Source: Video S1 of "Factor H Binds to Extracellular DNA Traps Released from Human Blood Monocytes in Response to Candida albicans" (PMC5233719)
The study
The authors isolate monocytes from the blood of healthy human donors, incubate them with the pathogenic fungus C. albicans, and use live imaging, fixed-cell staining and electron microscopy to ask how these immune cells respond in the first hours of contact.

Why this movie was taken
It is part of the basic description of the live encounter. Monocytes and GFP-expressing C. albicans were mixed 1:1 in growth medium with 10% complement-active human serum at 37°C and filmed by confocal laser scanning microscopy (40×). Single panel, fluorescence over transmitted light. Red: monocyte membrane, pre-stained with DiD. Green: C. albicans (GFP). Cyan: DNA stained with SYTOX blue, a dye present in the medium that does not cross an intact cell membrane. The methods give one image every 30 s for live imaging; the printed clock runs from 0 to 293 min. Scale bar 10 µm.

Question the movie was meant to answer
How do the monocyte, its membrane and its DNA signal, and the fungus behave over several hours together, and when and where does any change occur?

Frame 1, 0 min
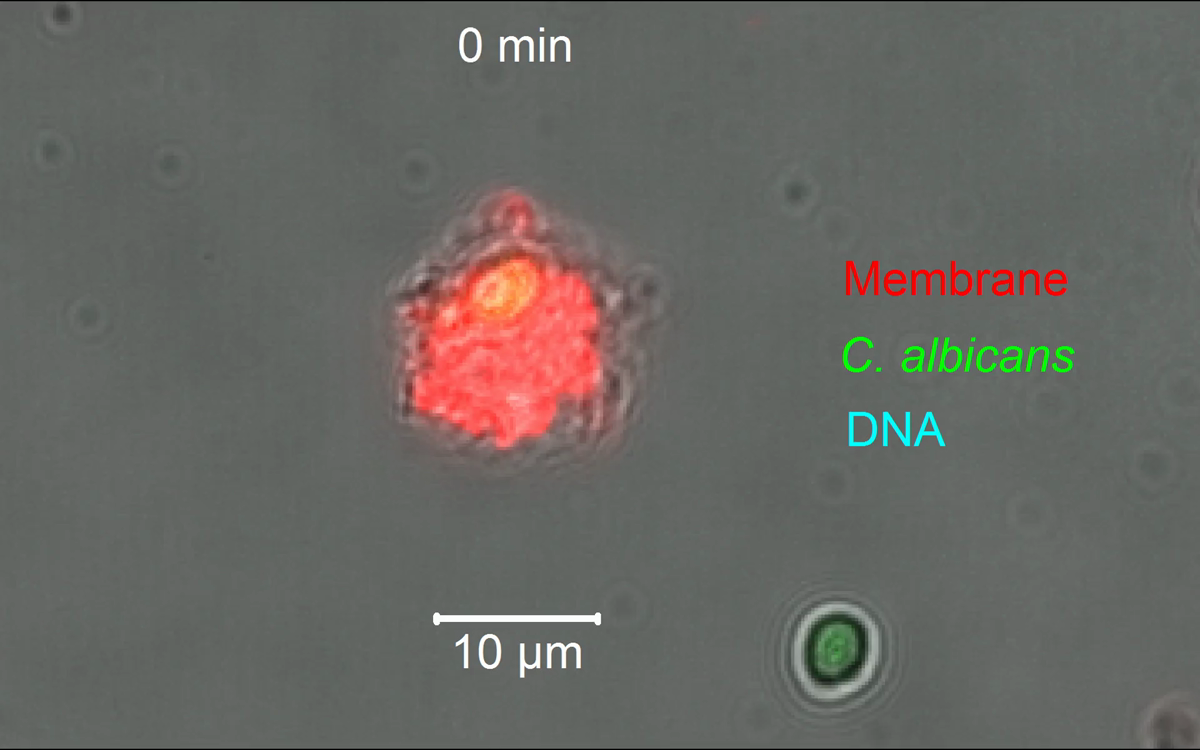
A human monocyte, a blood phagocyte, has met *C. albicans* yeast under conditions that favour both sides. Active complement in the serum can coat the fungal wall with C3b/iC3b, which monocytes bind through CR3 alongside the β-glucan receptor dectin-1. Serum at 37°C is also known to push yeast to form hyphae, which in other phagocytes can stretch or pierce the host cell. The experiment asks which outcome prevails, and whether the monocyte keeps its membrane and its DNA contained.

The encounter has already begun at time zero: one GFP-expressing yeast lies within the monocyte's outline near its edge, its GFP overlapping the DiD-labelled membrane. It has probably been engulfed, with membrane wrapped around it, although a single plane cannot exclude a yeast bound to the surface. The monocyte's DiD-rich body is about 12 µm across, and an irregular, ruffled margin brings the cell to about 16 µm; a small DiD-positive protrusion beside the yeast is also consistent with an active surface. DiD fills most of the cell body, so it probably marks internalised membranes as well as the plasma membrane. No SYTOX signal is visible, so the plasma membrane is still excluding the dye and no extracellular DNA is detectable. A second yeast lies free about 20 µm away, oval and without a germ tube, as is the associated one.

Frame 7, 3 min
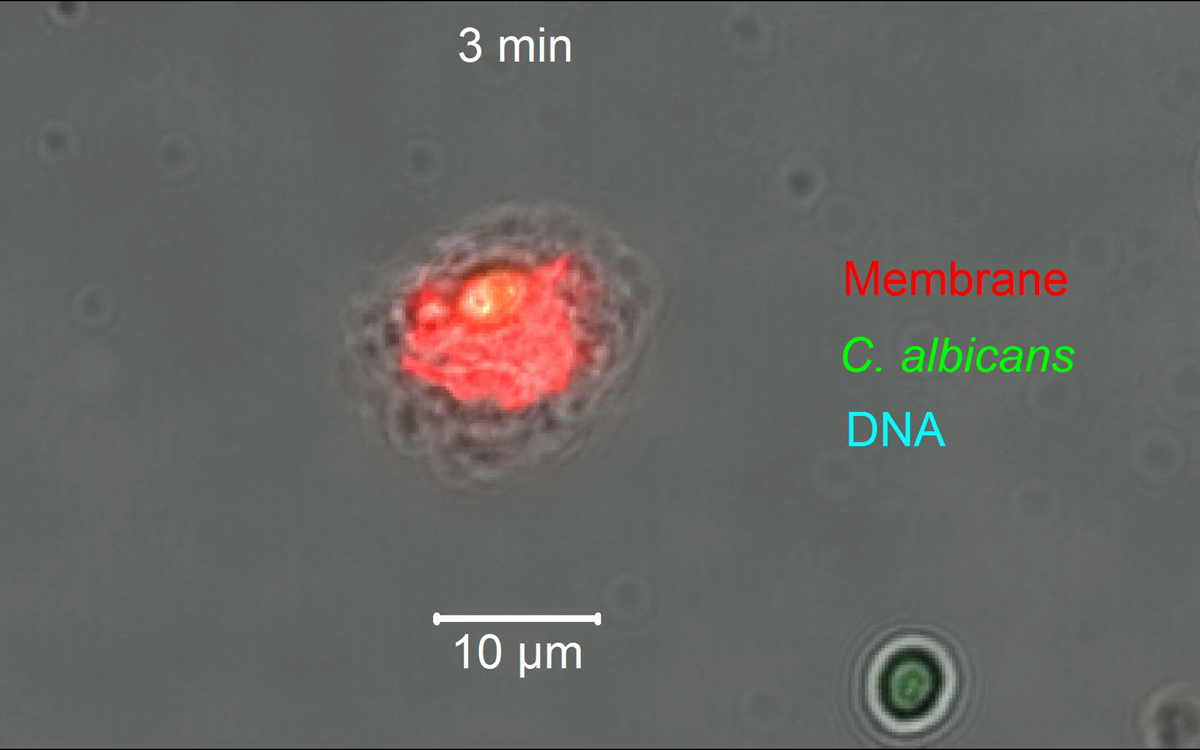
The monocyte is actively remodelling its surface while holding on to its yeast. The DiD-positive protrusion beside the yeast is gone within the first minute, and ruffles extend and fold back elsewhere around the margin. This turnover within tens of seconds is typical of actin-driven membrane. By 3 min, a broad, weakly DiD-labelled ruffled skirt surrounds a more compact DiD-rich body, suggesting that the cell is spreading thin folds around a core rich in internal membranes. With its ruffles, the cell is now 17–19 µm across at its widest.

The associated yeast keeps its place at the core's edge and tilts slightly as the cell changes shape. This supports engulfment or firm binding, but does not prove a closed phagosome. A small round DiD-positive structure beside it may be a vesicle or a ruffle fold.

The free yeast drifts about 5 µm away, so it is unattached. Neither yeast has a germ tube, and SYTOX remains absent: this vigorous ruffling belongs to a monocyte with an intact membrane.

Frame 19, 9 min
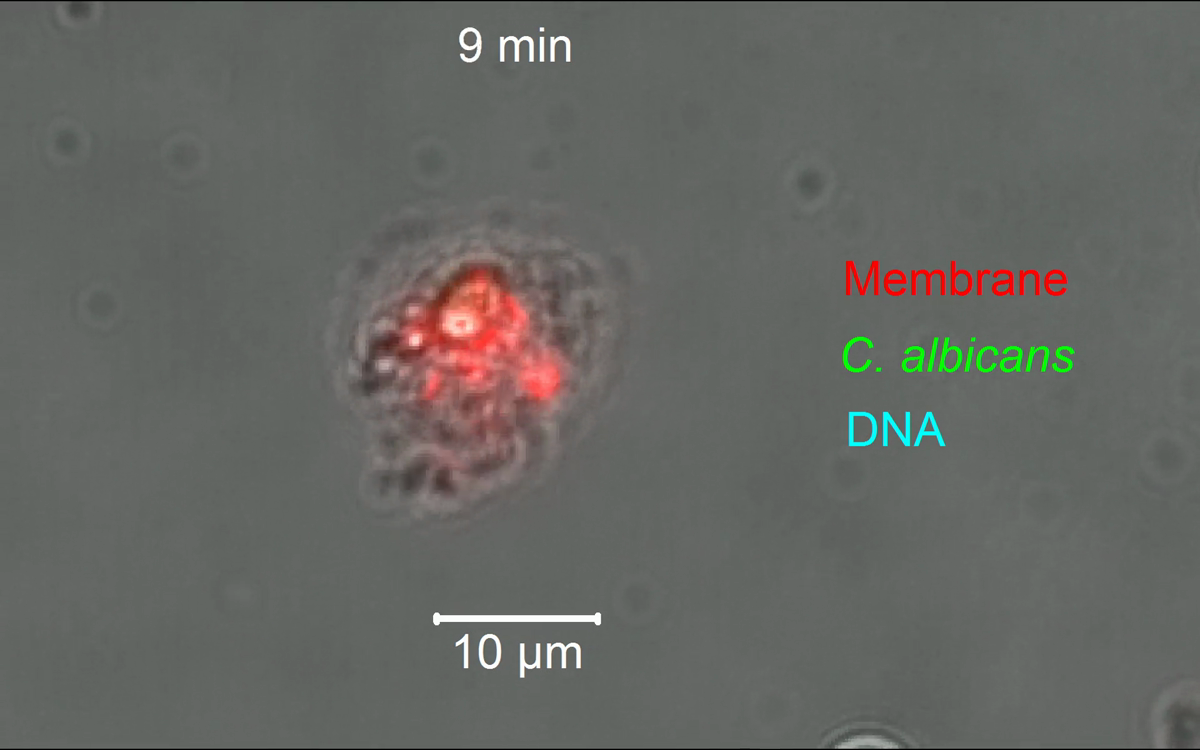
The monocyte keeps its yeast while repeatedly reshaping around it. A DiD-positive projection on the side away from the yeast reaches out at 6 min and is withdrawn within a minute; by 8–9 min a ruffled, weakly labelled lobe extends there instead. Such reversible probing fits cycles of actin assembly and collapse.

The DiD-rich area shrinks throughout, stays nearly continuous until 7 min, then breaks within two minutes into patches around the yeast and one rounded patch at the core's edge. Stationary specks around the cell blur slightly over the same minutes, so the optical plane is probably drifting away from the core; membrane redistribution could add to it. The loss of fill therefore says little about how much internal membrane carries DiD. DiD persisting beside the yeast still favours engulfment.

The yeast tilts and its GFP looks weaker, which could be focus and does not show killing. It has no clear germ tube. The free yeast has drifted almost out of view, uncaptured. SYTOX remains absent, so the patchy DiD does not mean the membrane has ruptured.

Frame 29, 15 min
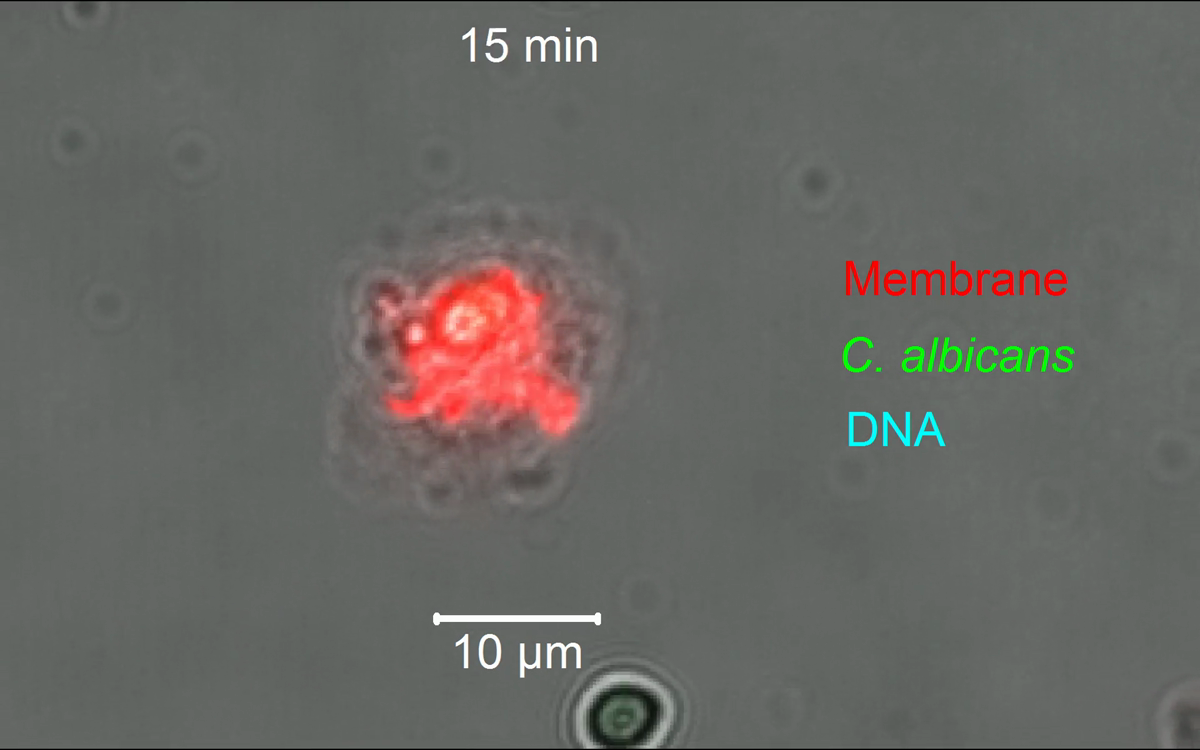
The monocyte still holds its yeast and keeps recycling its surface. Curled ruffles on the side away from the yeast form and flatten from minute to minute, and by 15 min that side is a broad, faint, thin skirt. The cell body stays almost in place, so the ruffling produces local probing rather than net migration.

DiD remains patchy and shifting until 14 min, then fills most of the core again between two successive images. The dye was loaded beforehand, so this recovery argues against bleaching or membrane loss. Stationary specks around the cell begin to sharpen in the same images, so the optical plane has moved back toward the DiD-rich core; the membrane itself need not have changed. DiD now borders the yeast on most sides, strengthening the case for engulfment, though phagosome closure remains unproven. Its weak GFP, now overlaid by DiD, cannot report viability.

Probably the same free yeast drifts back to about 13 µm from the monocyte's margin, still unattached; no protrusion clearly reaches toward it. Neither yeast shows a germ tube, and SYTOX remains absent.

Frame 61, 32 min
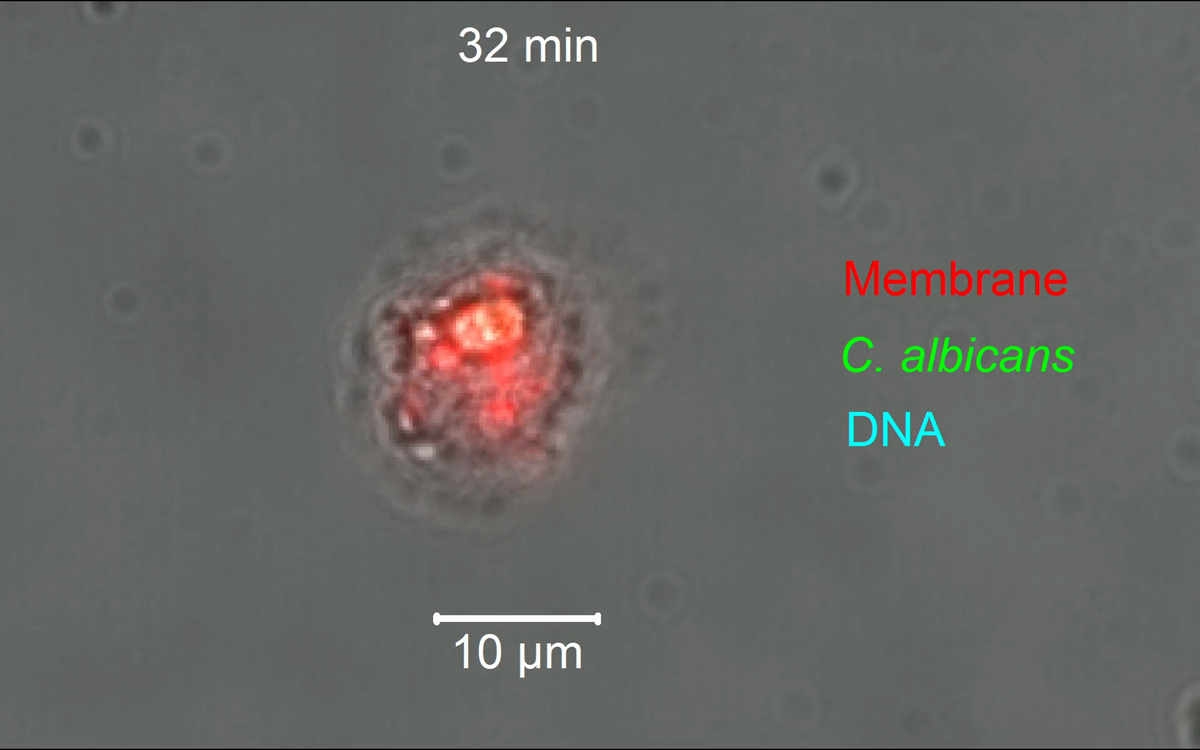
The monocyte keeps its yeast in a close membrane wrap and goes on probing around it. A DiD-rich rim borders the yeast all round from 16 min, and at 21–23 min a DiD-rich projection curls out beside the yeast and folds back within about a minute, as an actin-driven ruffle would. The rim stays bright as the core's broad fill shrinks into patches between about 23 and 32 min; the rounded DiD lobe on the side away from the yeast fades after 27–28 min. This fits a phagosome with retained membrane, but one plane cannot prove closure. Stationary specks blur gradually over the same minutes, so much of the DiD decline is probably focus drift, with membrane redistribution adding the unevenness.

GFP becomes clear again at 16 min, as focus returns, confirming that its earlier weakness was not loss of the fungus. The yeast stays oval, without a clear germ tube, so hyphal growth is not yet stretching its host. The monocyte's skirt keeps ruffling and is somewhat more compact by 32 min. Free GFP yeasts pass at a distance at 16–23 min, uncaptured. SYTOX remains absent: the plasma membrane still holds.

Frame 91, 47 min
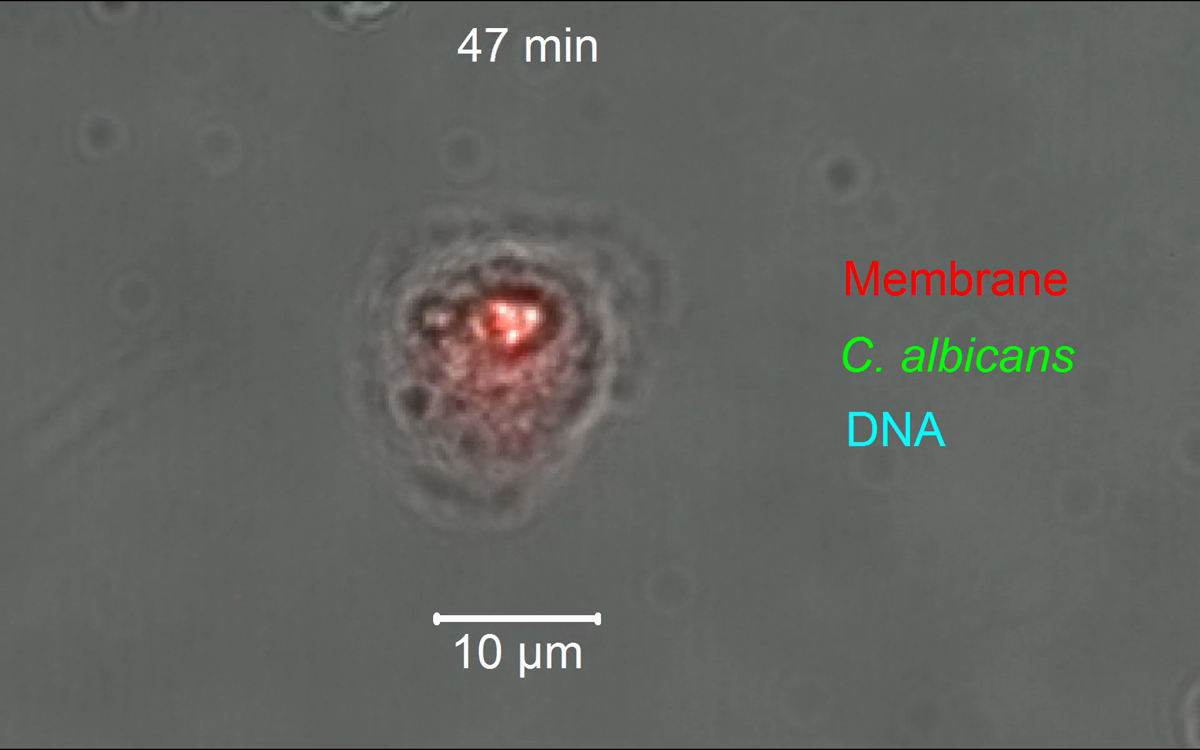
The monocyte keeps its yeast while the last broad DiD-rich membrane near it disperses or leaves the optical plane. At 34 min DiD spreads from the yeast to the core's edge; by 37 min the main patch lies on the opposite side, and from 40 min the rest of the core shows only faint, granular label. The grains may be small endocytic vesicles. Stationary specks keep blurring over these minutes, so focus drift probably dims the patches more than any loss of membrane or bleaching.

The yeast tilts within a dark border and looks more compact by 47 min, probably through rotation or focus. The whitish signal over it resembles the unlabelled refractile spots nearby, so it is probably transmitted light over DiD; weak SYTOX there cannot be excluded, and the masked GFP cannot report viability. Rounded bodies persist at the core's edge, possibly vacuoles or lipid droplets. No hypha emerges, the skirt still ruffles, and the monocyte's nucleus shows no SYTOX, so its membrane remains a barrier.

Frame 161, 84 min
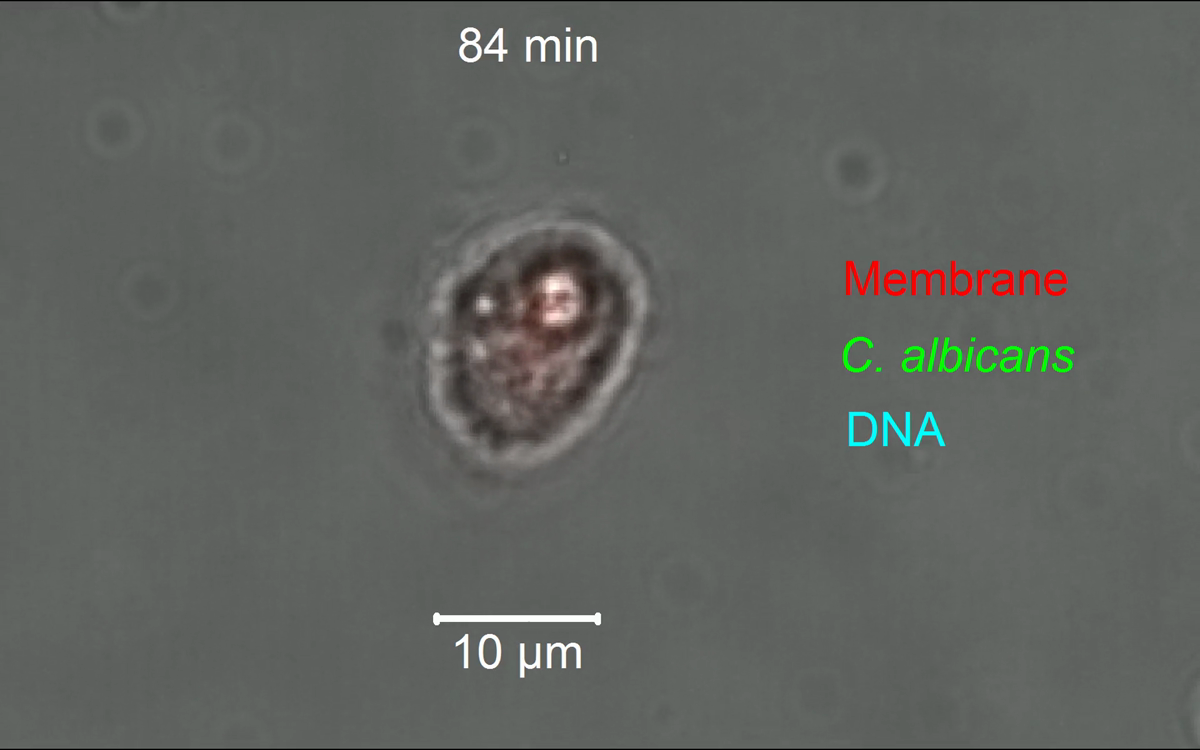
The monocyte stops spreading and draws itself into a compact, smooth-edged oval. The long flank nearest the yeast smooths first, from about 60–66 min, while the opposite side keeps ruffled lobes until about 78 min; by 84 min the skirt is gone all round and the cell has shrunk from about 19–20 µm to about 12 × 16 µm, with the bright halo included. Loss of the skirt all round suggests that actin-driven protrusion has given way to cortical contraction and weaker adhesion. In other phagocytes, rounding can precede lytic death or extracellular trap release, but it can also be reversible.

DiD fades steadily around the yeast and across the core. Stationary specks around the cell blur more and more over the same minutes, so the optical plane is probably leaving the cell; this also broadens the bright rim, which cannot by itself show a thicker cell. The yeast's presumed site stays refractile within the cell, with no distinct GFP; focus and masking are the likeliest reasons, and fungal damage cannot be inferred. No hypha stretches the monocyte. Its nucleus remains SYTOX-negative, so this contraction occurs before any detectable permeability.

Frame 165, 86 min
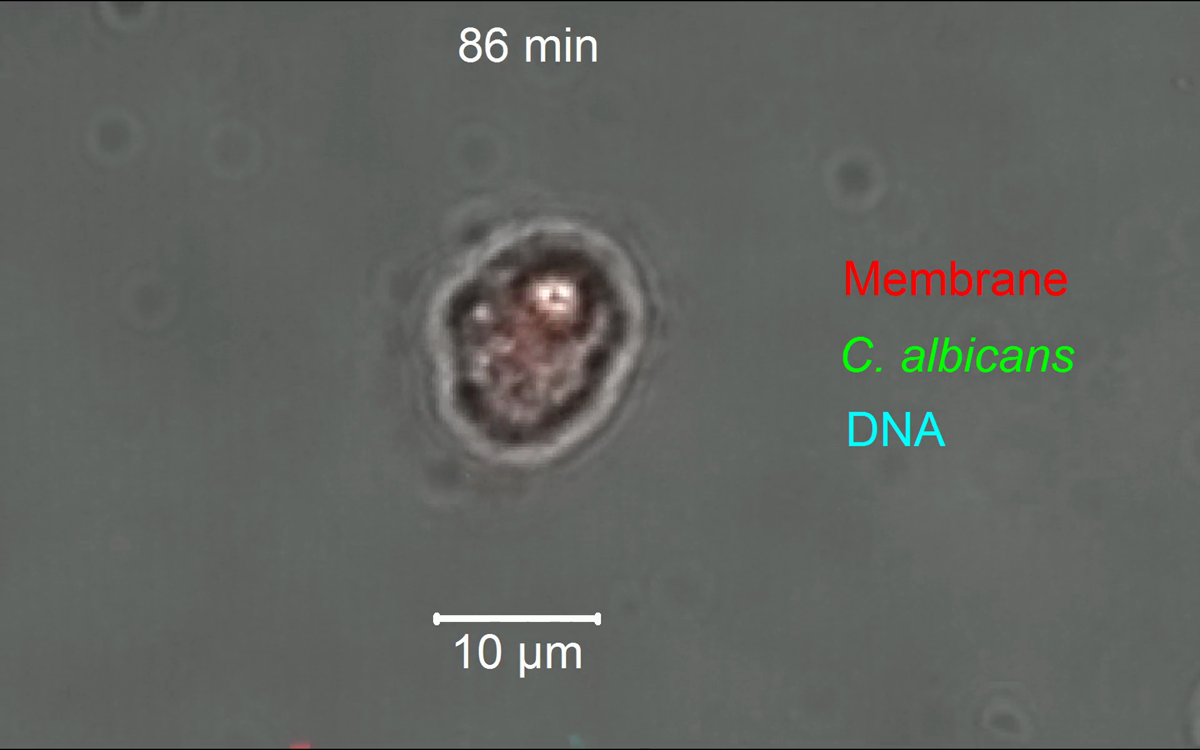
The monocyte stays contracted, and its cortex is still making small adjustments. Its long axis shortens by roughly 1 µm, and the flank away from the yeast becomes slightly indented, so the cell is less evenly oval than at 84 min. Faint, defocused rounded shadows become clearer just outside that flank between 85 and 86 min. They could be blebs, where membrane lifts from a contracting cortex, or remnants of withdrawn skirt, but neighbouring debris is also possible.

The yeast's presumed site stays bright and refractile within its dark border, without distinct GFP or a hypha. DiD gathers slightly more beside it, toward the cell centre, probably through a small shift of internal membranes or focus.

A tiny SYTOX-positive speck appears about 15 µm beyond the margin at 85 min, with another near the field edge at 86 min. They are probably drifting DNA or debris from elsewhere, because this monocyte's interior remains SYTOX-negative: contraction has not yet been followed by detectable membrane failure.

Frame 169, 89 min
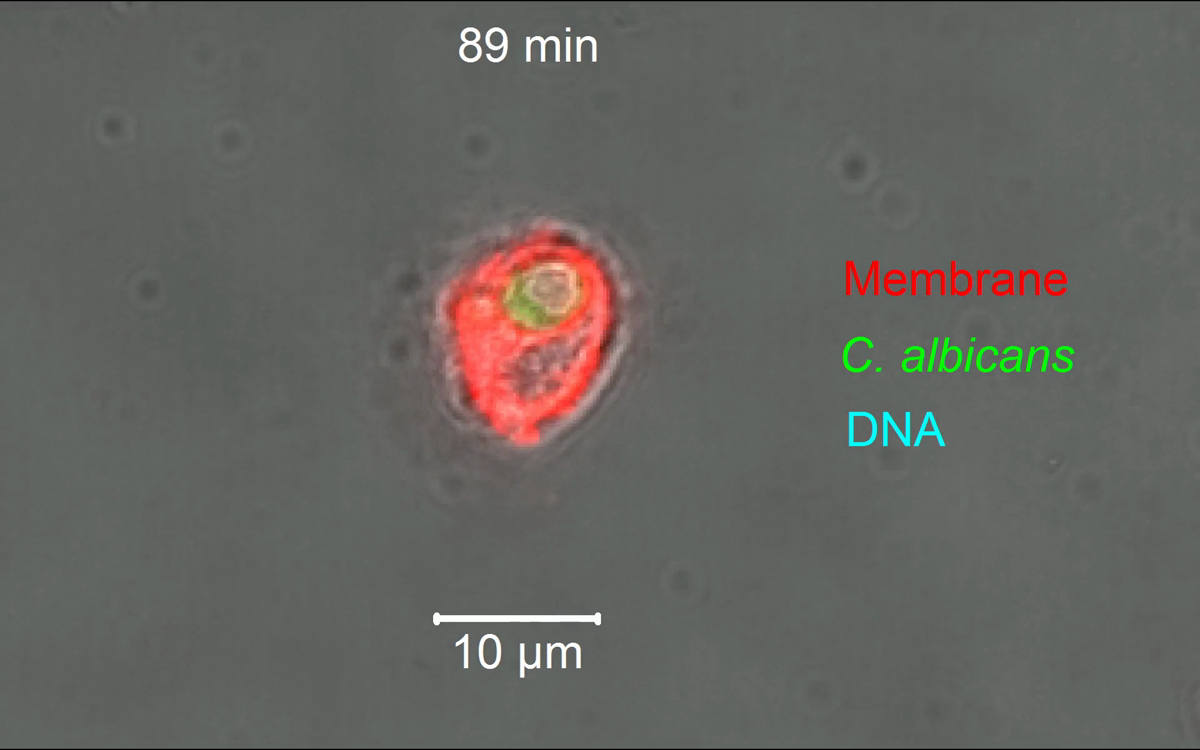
The monocyte still holds its membrane and its yeast. Between 87 and 89 min, DiD refills the cell body and GFP returns as stationary debris around it also sharpens, so the optical plane moved back into the cell. The dim DiD just before was therefore mostly focus loss, and the bright halo exaggerated the cell's size. Contraction itself was real, because the refocused monocyte still lacks a skirt and measures about 11 × 13 µm.

DiD now encircles the yeast, the strongest evidence yet for a phagosome, although closure is unproven. DiD also fills the cytoplasm, consistent with labelled internal membranes. GFP persists beside a rounder, pale part of the fungus, possibly its vacuole, a bud or a refractile overlay; protein is retained, but viability is uncertain. No hypha is visible.

A DiD-poor oval beside the phagosome is probably the nucleus. It remains SYTOX-negative, so the rounded monocyte still excludes the dye.

